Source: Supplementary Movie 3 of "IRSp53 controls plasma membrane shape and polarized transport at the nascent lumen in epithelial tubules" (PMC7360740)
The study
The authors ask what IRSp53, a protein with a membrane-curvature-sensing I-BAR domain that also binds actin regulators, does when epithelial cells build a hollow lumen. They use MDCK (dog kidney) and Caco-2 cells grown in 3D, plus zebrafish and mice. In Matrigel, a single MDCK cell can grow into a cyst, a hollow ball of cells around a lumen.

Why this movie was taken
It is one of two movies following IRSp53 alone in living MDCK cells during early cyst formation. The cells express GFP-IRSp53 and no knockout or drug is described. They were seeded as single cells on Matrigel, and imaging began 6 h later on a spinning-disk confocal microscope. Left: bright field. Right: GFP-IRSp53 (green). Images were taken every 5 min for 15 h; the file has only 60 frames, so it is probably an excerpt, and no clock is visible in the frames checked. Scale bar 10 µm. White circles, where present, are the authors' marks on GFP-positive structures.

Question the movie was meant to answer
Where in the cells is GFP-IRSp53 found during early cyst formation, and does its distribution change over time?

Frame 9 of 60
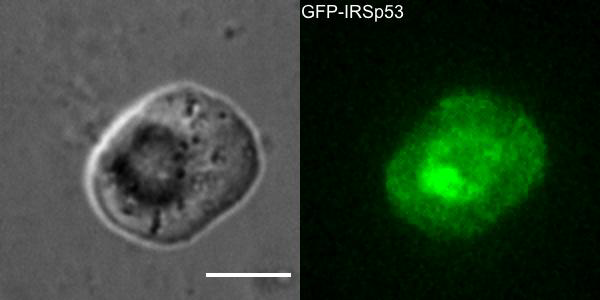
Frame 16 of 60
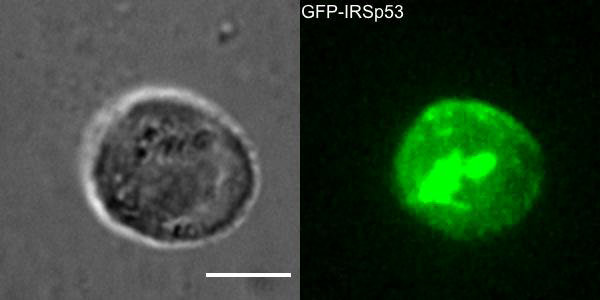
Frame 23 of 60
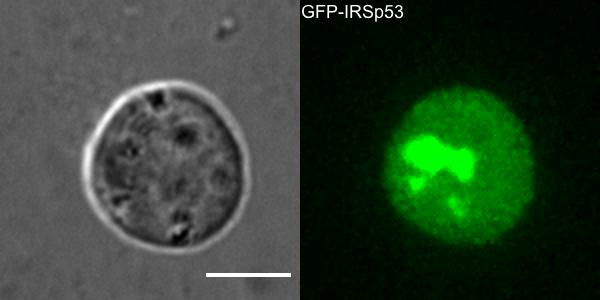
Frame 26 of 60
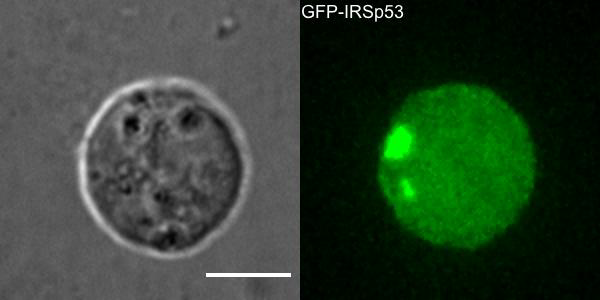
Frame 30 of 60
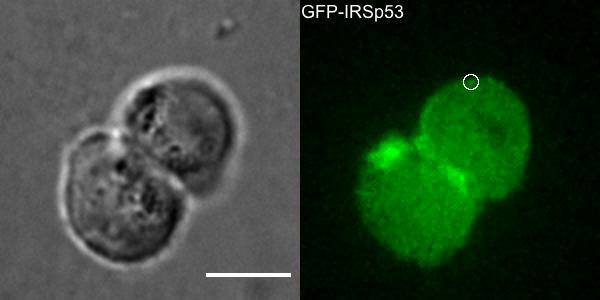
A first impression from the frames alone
The internal IRSp53 domain grows, nearly dissolves in mitosis and regrows, like a cell-cycle-regulated assembly. Seen: a compact smooth-edged domain builds up from frame 7 to about frame 22, shrinks sharply at frames 23-29 as the cell rounds, then regrows in one daughter at frames 33-37. While it shrinks, the remaining cytoplasm becomes very even. Earlier measurement in the notes found total in-plane GFP roughly constant. Established: Golgi and endosomal clusters fragment in mitosis, and several protein condensates dissolve in mitosis through phosphorylation. Inference: this could be a membrane cluster or a membrane-associated condensate whose scaffolding is switched off by mitotic kinases. Release could supply the pool that marks the new contact. Overexpression may exaggerate it.

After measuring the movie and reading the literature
IRSp53's inner clusters fade during cell division
In one kidney cell filmed as it divided, a large internal cluster of the membrane-shaping protein IRSp53 mostly faded and partly came back, and scattered spots in a second cell did so more weakly; the cluster is probably a known internal membrane compartment, but why its signal fades was not tested.

The cause of the fading was not tested: these single-plane movies carry no membrane marker on the cluster and no kinase perturbation. What is seen comes from one cell with a large IRSp53 domain and, more weakly, from a second cell with small spots.

In the main movie GFP-IRSp53 spots merge into a lobed internal cluster of about 3,400 pixels (49 µm2) by frame 22. As the cell rounds it shrinks to about 540 pixels at frame 28 and 240 at frame 29, whichever threshold is used. The remnant stays bright and sharp to frame 28, so blurring alone is a poor explanation, but its centre moves about 5 µm to the cortex and some may have left the plane.

Regrowth is partial. The remnant passes to one daughter and reaches about a third of the former size by frame 36, then breaks up. The sister forms clusters without a visible remnant.

In Movie 2, spot area is 912-2098 pixels in all 72 frames before mitosis, 444-669 in all five mitotic frames, and 1300-2095 afterwards, when the new contact contributes. Movie 1 has no comparable cluster. There GFP becomes even mostly because the dark nucleus disappears.

The paper helps identify the cluster. In fixed cells similar clusters overlap F-actin, PODXL, RAB7, RAB11a and RAB35, but not EEA1, LAMP1 or Giantin. Immuno-EM of two-cell cysts shows whorled, stacked membrane at circled IRSp53 areas, although gold is also spread through the cytoplasm. I infer that the movie's domain is such membrane, which makes a pure protein droplet or Golgi unlikely.

Several measurements do not favour release of IRSp53. Cytoplasmic signal falls in both cells rather than rising; the cell edge shows no clear loss; fine-scale contrast in the main movie barely changes because a bright remnant stays. IRSp53 was not enriched on PODXL spots in Movie 1, so their survival proves nothing. Cell growth in the plane, saturation and nuclear mixing confound the budget, so release is neither shown nor excluded.

The nearest opened paper follows PODXL through the first division of the same cell type: vesicles in metaphase, recycling compartments in telophase, then the contact. The RAB11 effector FIP3 is likewise cytosolic in metaphase and membrane-bound by telophase. What remains new is the IRSp53 time course, in one clear and one weaker cell. The paper shows this movie from division onward with the patch unmarked, and I found no description of the loss and return. Z-stacks with PODXL or RAB11a, and IRSp53 lacking its 14-3-3 sites, would decide.

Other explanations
1) Mainly leaves the focal plane: about 20%, and a likely contributor. For: about 5 µm move to the cortex, blurred frame 29, one plane, no cytoplasmic gain. Against: smooth seven-interval decline, sharp remnant to frame 28, scattered spots in Movie 2 fade too. 2) IRSp53 released from surviving membrane by mitotic phosphorylation: sits inside the 70%, not separable. For: timing only. PODXL spots survive at the periphery in Movie 1, but GFP was not enriched on them before mitosis (0.87-1.18) or during it (0.94-1.11), so that test is uninformative. 3) Membrane-free or membrane-attached condensate: about 5%. For: rounded parts, merging. Against: lobed shape, markers, membrane whorls in EM; no FRAP. 4) Overexpression artefact: about 5%; whorled membrane could itself be promoted by excess I-BAR protein, and no endogenous live data exist here. 5) Golgi: against, Giantin-negative. Evenness as proof of release is rejected: loss of the nuclear boundary mixes GFP by itself (Movie 1).

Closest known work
Nearest: PMC4822036 (opened in passages): MDCK cysts, PODXL on plasma membrane and vesicles in metaphase, in recycling compartments in telophase, then at the contact. Same cells and timing; differs in protein. New here: IRSp53 clusters fading before and returning after division, seen in 1 cell with a large domain and 1 weaker. PMC7360740 (source, opened): same clusters and markers, no mitotic cycle found. PMC3310825 (opened in passages): RAB11 effector FIP3 cytosolic in metaphase, on membranes by telophase; HeLa, different protein; its mapped phosphosites did not control the move. PMC12852427 (opened in passages): RAB11/transferrin membranes in peripheral AnxA2 condensates in mitosis; those grow while this shrinks. PMC6351565 (opened in passages): 14-3-3 inhibits phosphorylated IRSp53; no mitotic localisation in passages read. PMC11609601 (opened in passages): MDCK two-cell apical endocytosis; no IRSp53 passage returned. Abstracts only: PMC4634128 (IRSp53 phase separates along tubules in vitro), PMC2198941 (recycling drops on mitotic entry), PMC7808676 (CDK1/Aurora mitotic receptor storage). PMC3989674 could not be opened.

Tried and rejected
In-plane GFP conservation as proof of release: rejected (single plane, saturation, area 17.6k -> 22.6k px). Cytoplasmic budget: expected rise about 6% by my estimate, observed a fall in both cells, confounded. Evenness: confounded by nuclear mixing. GFP on PODXL spots: not enriched beforehand, uninformative. Cortical rim ratio: no clear mitotic loss (0.66-0.88 before, 0.76-0.83 in 24-29), so no sign that IRSp53 leaves membranes generally. Fine-scale and 99th-percentile contrast in the main movie: no clear fall. Patch tracking after frame 34 merges with the contact. Searches for IRSp53 or I-BAR protein in mitosis found no report of this; open collection only.

